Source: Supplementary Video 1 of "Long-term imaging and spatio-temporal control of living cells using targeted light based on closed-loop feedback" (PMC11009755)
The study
The authors adapt a low-cost, 3D-printed, Raspberry Pi-based microscope and light projector (the DOME) so that it can sit inside a cell culture incubator (37 °C, 5% CO2, about 90% humidity), image mammalian cells and project light patterns onto them.

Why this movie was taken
It is a test of imaging living cells inside the incubator. A monolayer of Madin-Darby Canine Kidney (MDCK) epithelial cells was scratched to make a wound (scratch assay) and filmed in brightfield with white LED light and a 10x objective. It is a single panel with no fluorescent marker; the text describes projected light patterns for the other supplementary video, not for this one. Images were taken every 5 min for 24 h; the clock at top left appears to be hours:minutes. The field of view is about 2.38 x 1.38 mm. Scale bar 0.5 mm. The movie opens with a title card, which is not data.

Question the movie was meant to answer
What do the cells and the scratched area look like over 24 h, and how well can the cells be seen throughout?

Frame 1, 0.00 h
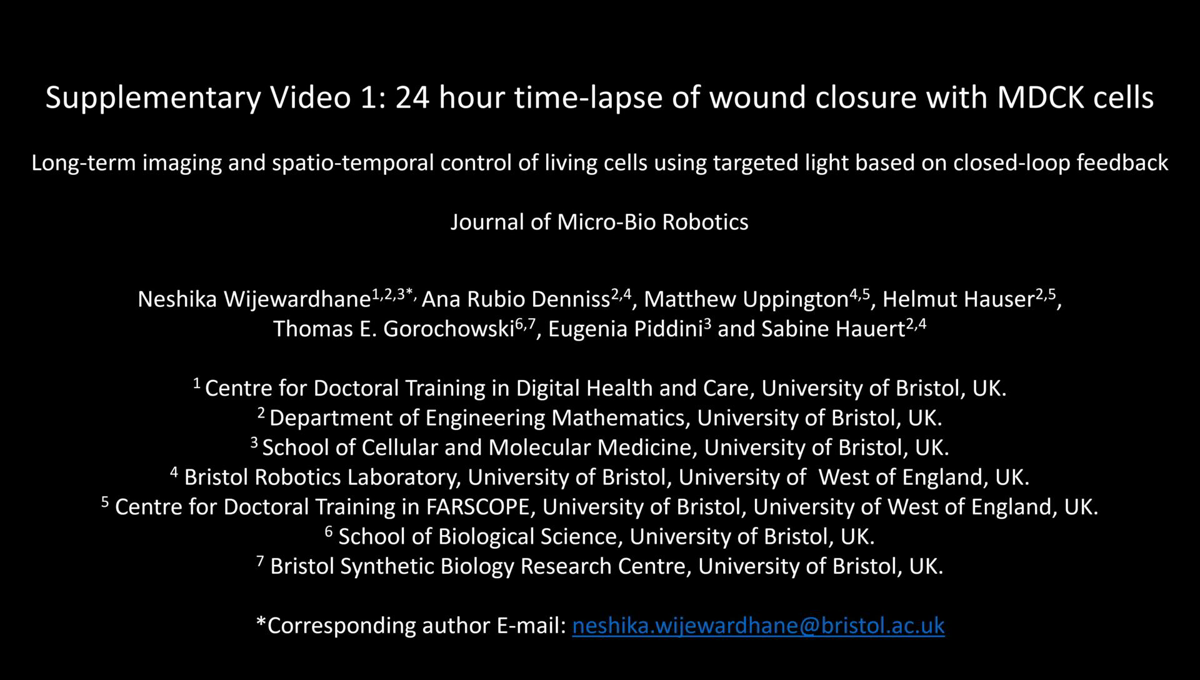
MDCK cells are kidney tubule epithelial cells that, when confluent, form a cohesive sheet: E-cadherin junctions tied to actin and myosin couple neighbours mechanically, tight junctions seal the sheet, and integrins anchor each cell to the substrate. Crowding in such a sheet normally restrains movement and division. A scratch removes a strip of cells and gives those at the margin a free edge. In other MDCK wound studies, edge cells respond within minutes to hours with calcium and ERK signalling, then extend Rac-driven lamellipodia over the bare surface. Because junctions persist, they pull on followers several rows back, which also crawl, so the sheet advances collectively, often in fingers behind leader cells. Spreading and later division help cover the area, and contact between opposing fronts normally stops the advance.

This experiment asks whether such a wounded sheet can be followed for 24 h inside an incubator, and what becomes of the gap. No marker reports signalling or junctions; brightfield contrast will come from cell edges, thickness and rounding.

The cells' state is still unknown, since this frame is only the title card. Its phrase "wound closure" is the authors' description, so closure remains to be judged from the cells themselves.

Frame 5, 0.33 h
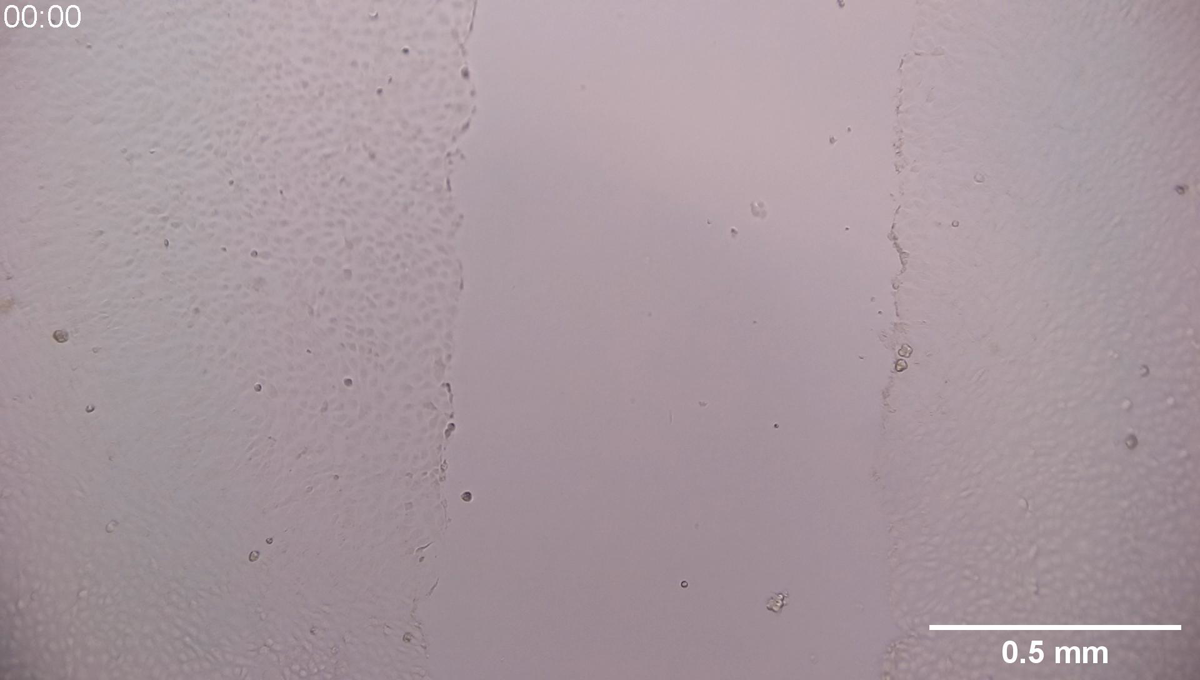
The wounded sheet is at its starting point: the movie's clock reads 00:00, so this is the baseline and no cell response has been recorded yet. Two MDCK monolayers, packed as a continuous cobblestone, face each other across a strip about 0.85-0.9 mm wide, dozens of cell diameters. Both margins are nearly straight, with no fingers or obvious broad lamellipodia, as expected when the scratch rather than migration has set the edge.

Dark, rounded or crumpled material lines both margins, probably cells torn, killed or curled back by the scratch. The bare surface holds almost no spread cells, so most cover would have to come from the two sheets. The few single round bodies in the gap are likely detached cells or debris, but the two clumps could be groups of living cells left behind, and whether they spread would tell. In other studies MDCK fronts advance at roughly 10-30 µm per hour (about 30 in freely expanding monolayers, PMC7498264); about 18 per front would be needed here, so closure within 24 h is plausible but not assured. Individual cells are faint but resolvable, less clearly where illumination is uneven.

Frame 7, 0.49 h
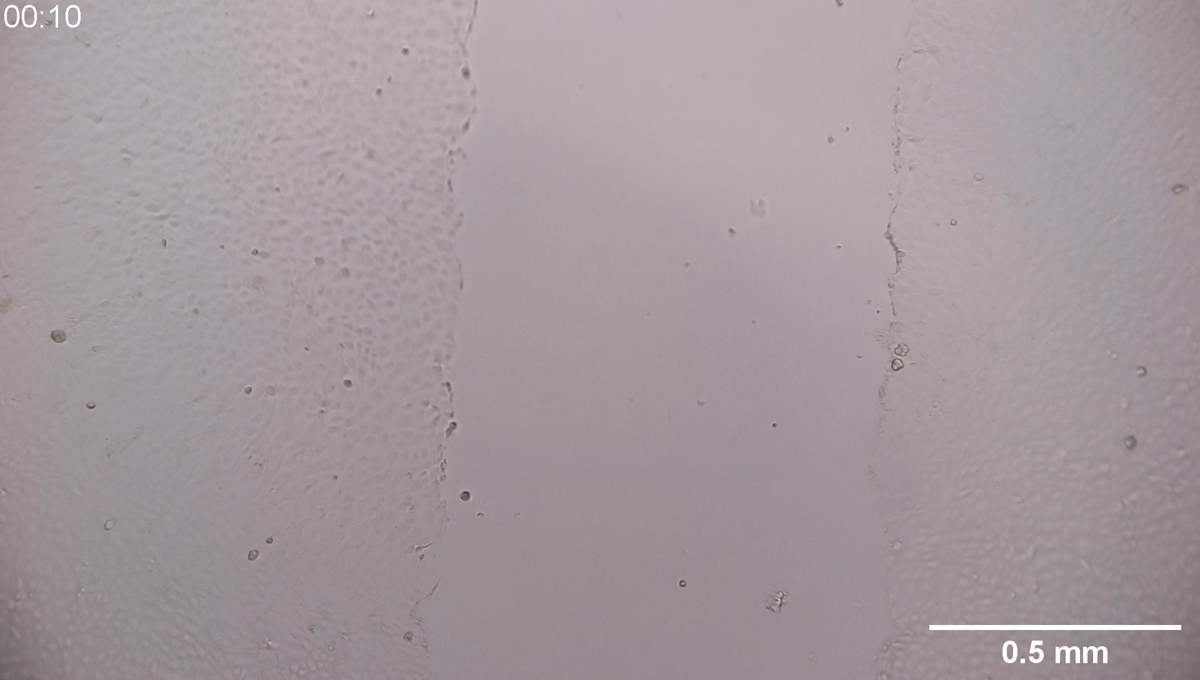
The two MDCK sheets have not visibly advanced in the first 10 minutes. The gap is as wide as before, and the margins are still nearly straight and lined with the same dark debris, with no clear lamellipodia or leader cells. The slight displacement of parts of the field does not narrow the gap, so it does not count as migration. At the 10-30 µm per hour reported for other MDCK fronts, an edge would move only about 2-5 µm in this time, one or two pixels here, so early crawling would be barely detectable. Edge cells may already be signalling and rearranging actin, but brightfield cannot show this.

A few small bodies change position over the bare strip and the sheets, while larger clumps stay put. The mobile ones are probably loose dead cells or fragments carried by the medium. Changes in sheet texture probably reflect focus or illumination rather than altered cell shape.

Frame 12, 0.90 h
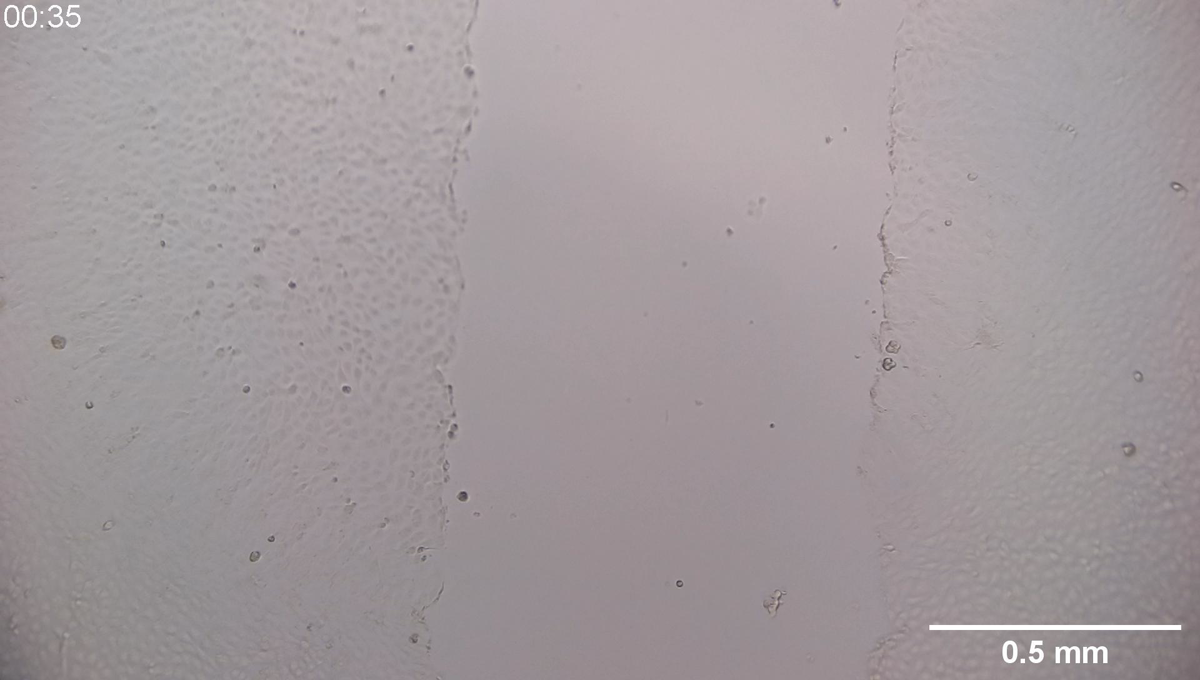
Both MDCK sheets have begun to edge into the wound, at similar speed. Measured against debris stuck to the bare strip, the two margins gained on average about 5-8 µm in 25 minutes, or roughly 10-20 µm per hour each, with local values from almost nothing to about 14 µm. Two rounded bodies on the right margin moved inward with one of its faster stretches, and the left margin advanced along nearly its whole length. These values rest on a few pixels.

The cell texture more than about 200 µm behind either edge shows no movement above the error of a few micrometres, so motion is still greatest at the free edge and has hardly reached followers. Probably the compressed edge cells are flattening and spreading as actin protrusions form; elastic relaxation of the crowded sheet could add to it. Lamellipodia are not resolved, and no fingers have formed, so the front still moves as a broad line.

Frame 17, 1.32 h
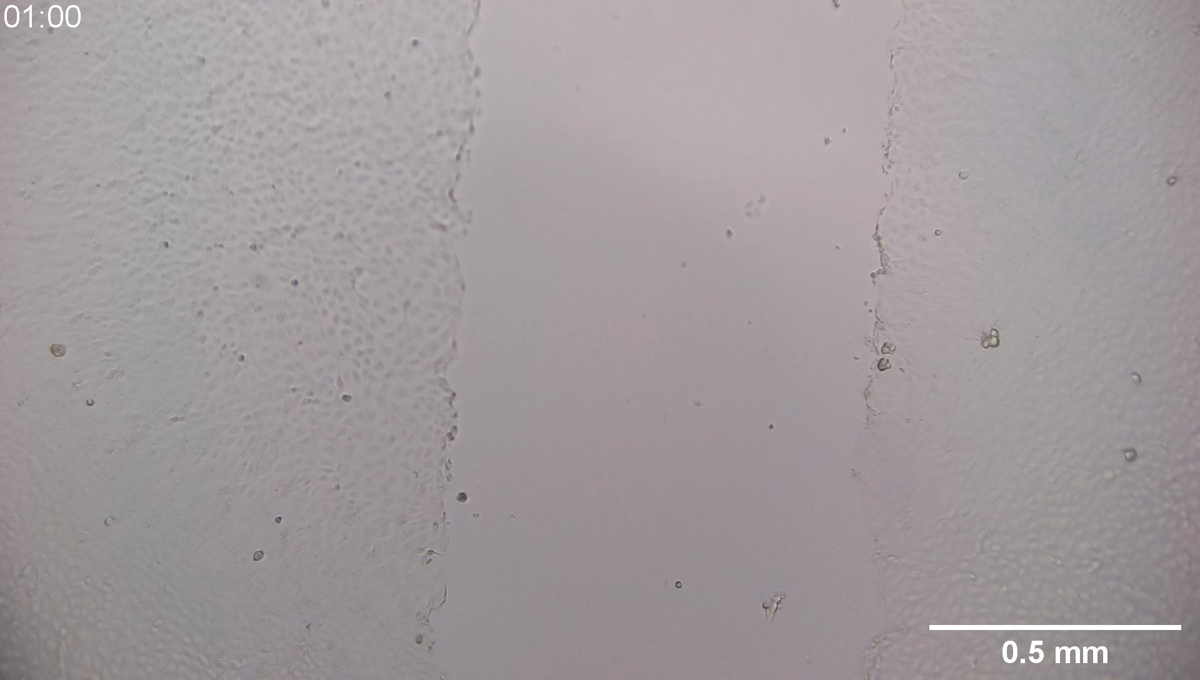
The two MDCK sheets keep creeping into the wound as broad, cohesive fronts. Measured against debris stuck to the bare strip, both margins gained on average about 4-7 µm in 25 minutes, locally up to about 12, or roughly 10-16 µm per hour. More than 0.8 mm remains open, with no fingers or resolvable lamellipodia.

Two bodies lying 100-200 µm behind the right edge drifted toward the gap by about 15-20 µm, but the cell texture there moved far less, so they slid over the sheet. Another on the left sheet travelled about 60 µm parallel to the wound. Such bodies are loosely attached and report the cells poorly; followers have still hardly moved.

About 200 µm behind the right edge, a flat patch of the sheet drew in radial streaks at 00:30-00:35, broke into bright, bubbling lumps by 00:40, and shrank to one smooth rounded mass about 35 µm long. This arose from within the sheet, so it is not debris that settled. It looks like one or a few cells blebbing, dying and being pushed out by their neighbours, although no death marker confirms it.

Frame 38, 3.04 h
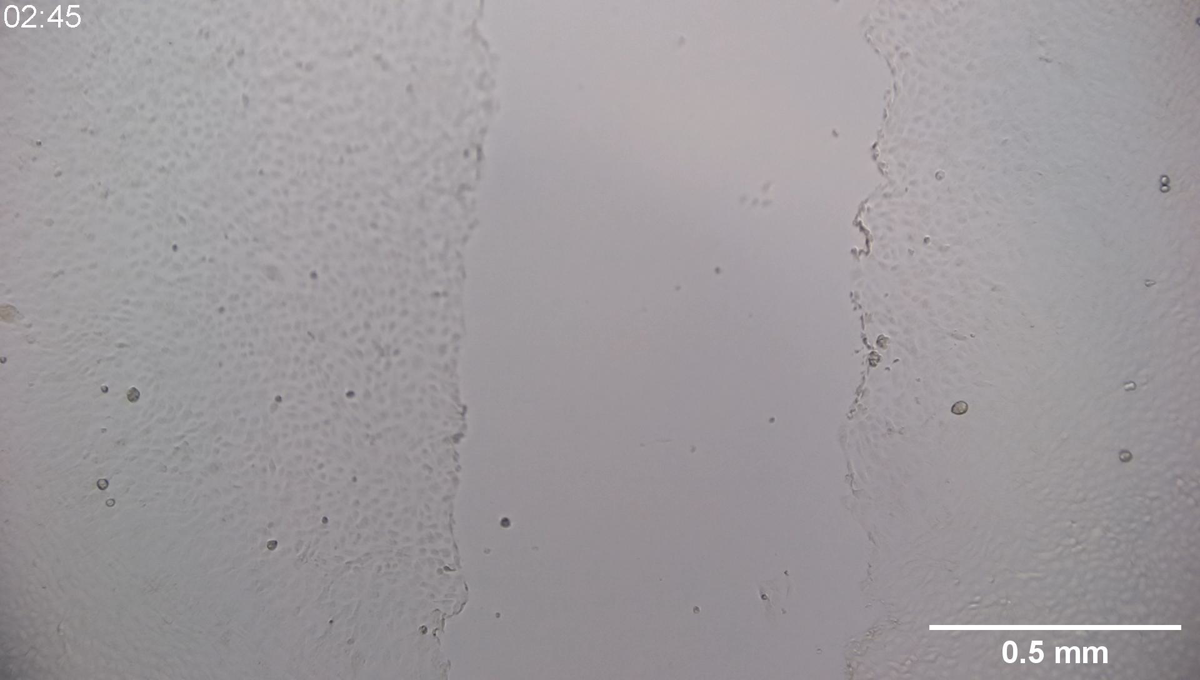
Both MDCK sheets are still closing the wound collectively, but their edges are losing the straight shape left by the scratch. Against debris stuck to the bare strip, the left margin gained about 15-45 µm in 1 h 45 min near its ends but under 10 µm along part of its middle. The right gained about 10 µm in places and 35-50 µm in others, leaving shallow lobes separated by notches. The two fronts average perhaps 10-20 µm per hour each, and nearly 0.8 mm remains open.

Followers have now joined: cell texture 100-300 µm behind the right edge moved inward about 35 µm, and 200-480 µm behind the left about 20 µm, while deeper cells barely moved. Pulling through junctions and follower crawling would both do this. Cells also divide: two a little behind the left margin rounded up and split into paired daughters at about 01:30 and 01:40.

The two clumps left in the gap are living cells. The lower one flattened into a small spread group, and the upper one separated into about four or five adherent cells. Between 02:00 and 02:05 the whole field jumped by about 20 µm and several round bodies shifted further, one from the left margin into the gap, so the culture was probably jolted.

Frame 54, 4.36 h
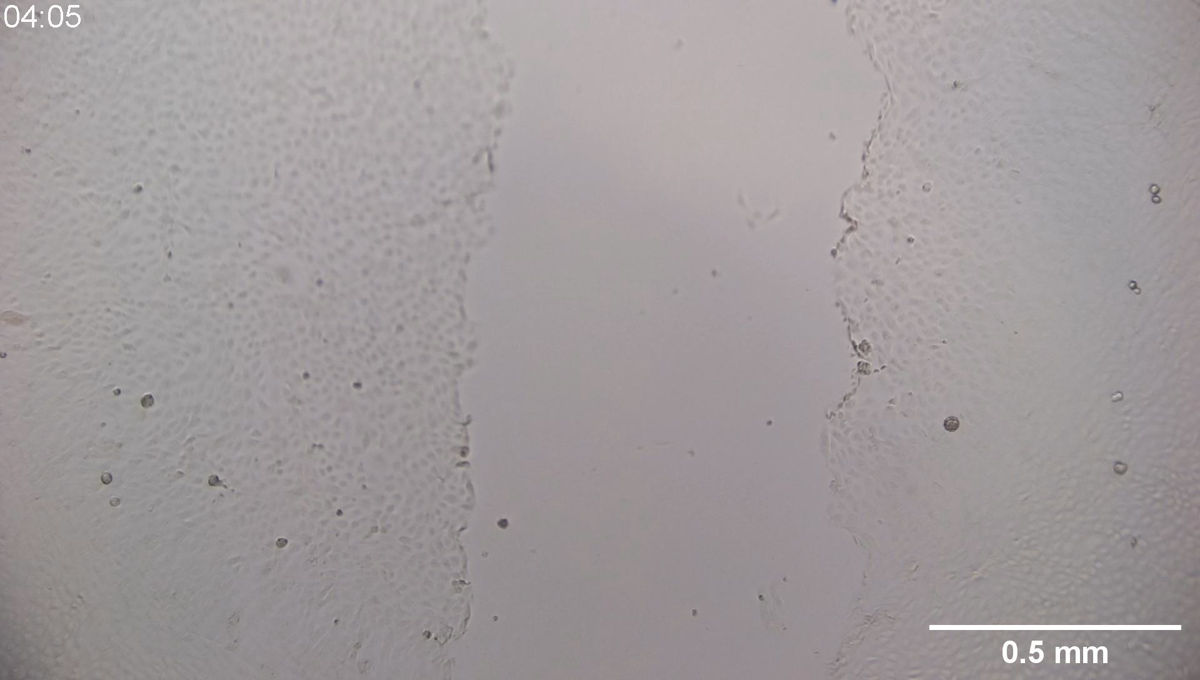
The two sheets are still advancing together at nearly the same speed. Measured against debris fixed to the bare strip, the right margin advanced mostly about 15-35 µm in 80 minutes and the left mostly 10-30 µm, so roughly 0.7-0.78 mm remains open. The pace is steady, not accelerating. If it holds, the gap would close only around the end of the 24 h.

On the right, the lobes and notches persist as the whole edge moves. Dark torn material there travels inward with the cells, so it does not pin the margin firmly. Cells 100-300 µm behind this edge moved inward by a similar 20-25 µm, fitting followers that crawl and are pulled through junctions. Deeper bodies moved unevenly, partly along the wound, so their motion is less telling.

No distinct leader cells or lamellipodia are resolved. Deep in the left sheet one cell rounded and divided at about 03:00, and from about 03:05 another flat cell contracted into a dark ball with a trailing tail and stayed so, which fits death or extrusion rather than debris settling. Other new round bodies could be either.

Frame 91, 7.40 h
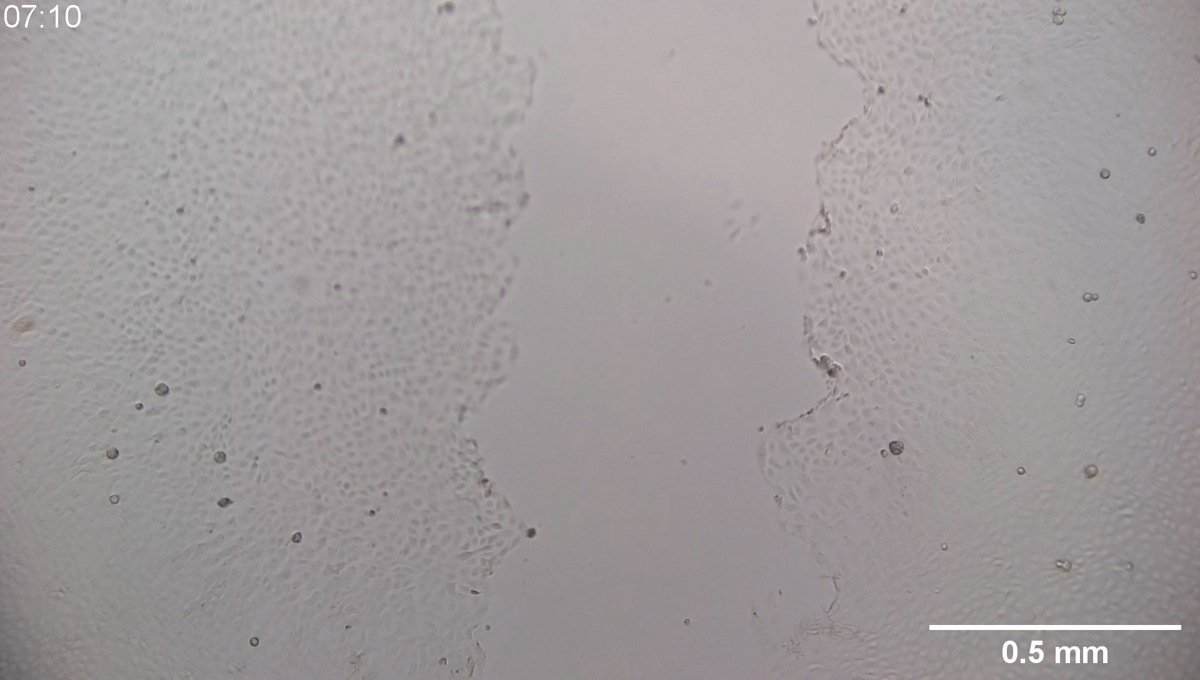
Both sheets now advance faster but very unevenly, so the wound edge has become scalloped. Relative to debris fixed on the bare strip, the fastest stretches gained about 100-125 µm in 3 h 5 min (30-40 µm per hour) while the slowest gained only 15-35 µm, and roughly 0.5-0.67 mm remains open. The average front speed has risen by about a third, to 22-24 µm per hour, and closure could come before 24 h.

A broad lobe leads on the right. On the left, a pointed projection formed near a round body that lay still until about 05:05, then moved inward roughly 70 µm with the tip, so cells are probably pushing or carrying it. This resembles an early finger, though no leader cell is resolved.

The right lobe's front carries little torn material and outran the dark-lined stretch above it, which partly revives local restraint by debris. Migration has spread deep on both sides: cell texture roughly 0.4-0.7 mm behind the right edge and 0.5-0.9 mm behind the left moved inward about 40-50 µm, probably through junctional pulling and follower crawling.

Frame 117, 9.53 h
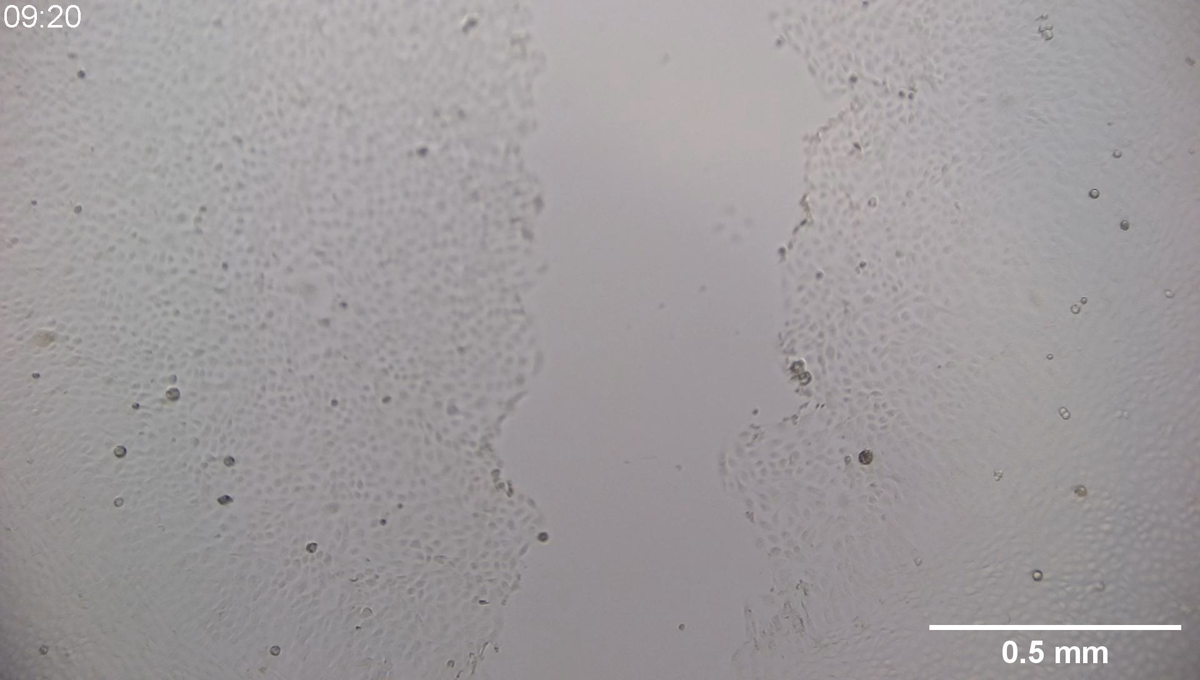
The two sheets are still closing the gap as cohesive fronts, but on the left the hollows are now advancing faster than the points. Relative to debris fixed on the bare strip, the hollow above the left projection gained about 70-85 µm in 2 h 10 min, while the projection's tip gained only about 35 µm. That argues against my early-finger reading: a leader-driven finger should outrun its neighbours. Probably cells in the hollow crawl while junctions, and perhaps a contractile actomyosin cable as described at concave edges in other MDCK wounds, pull the margin straighter.

The right lobe still leads, gaining about 60 µm against 25-45 µm along the debris-lined stretch above, so the debris slows the edge at most. Below the lobe, the right sheet reached the spread cells left in the gap by about 08:00 and had absorbed them by about 09:00, so these survivors now form part of its front. Bodies deep on the left sheet moved inward about 30-50 µm; those far back on the right moved mostly 10-30 µm. If they ride on cells, rear followers are moving on both sides.

About 0.42-0.57 mm remains open; at this pace closure would come at roughly 20-24 h.

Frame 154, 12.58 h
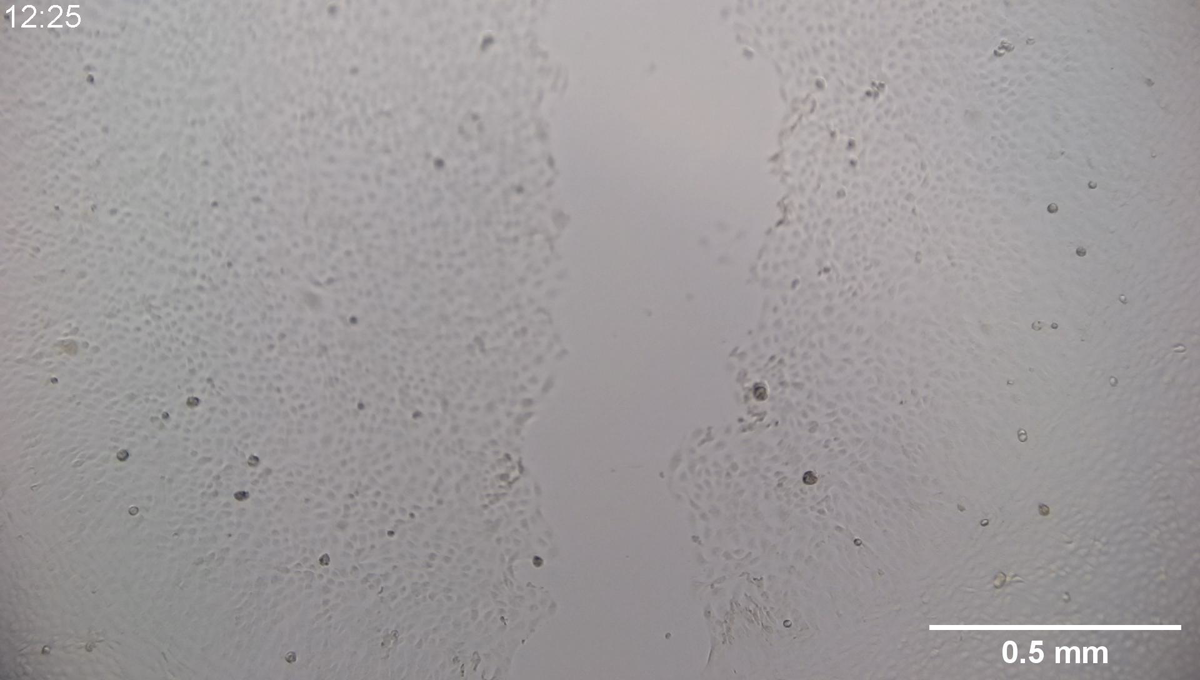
Both sheets continue to close the gap at a combined 40-50 µm per hour, while the left margin smooths out. Relative to debris fixed on the bare strip, its deepest hollow gained about 90-100 µm in 3 h 5 min, its upper stretch about 65 µm and its former projection less, so the point has nearly merged into the front. This supports junction-coupled crawling, perhaps with actomyosin tension, evening out the edge. Cells now lie ahead of torn material in that hollow, so debris is not a lasting barrier.

The right lobe gained about 80 µm and still leads, and cells largely filled the notch near the top of that margin; the debris-lined stretch between gained only about 10-40 µm. Bodies 500-700 µm behind the right edge moved inward about 45-60 µm, faster than before. If they ride on cells, more rear followers have been recruited, probably as tension and freed space spread backward.

About 0.27-0.44 mm remains open, pointing to closure around 19-22 h.

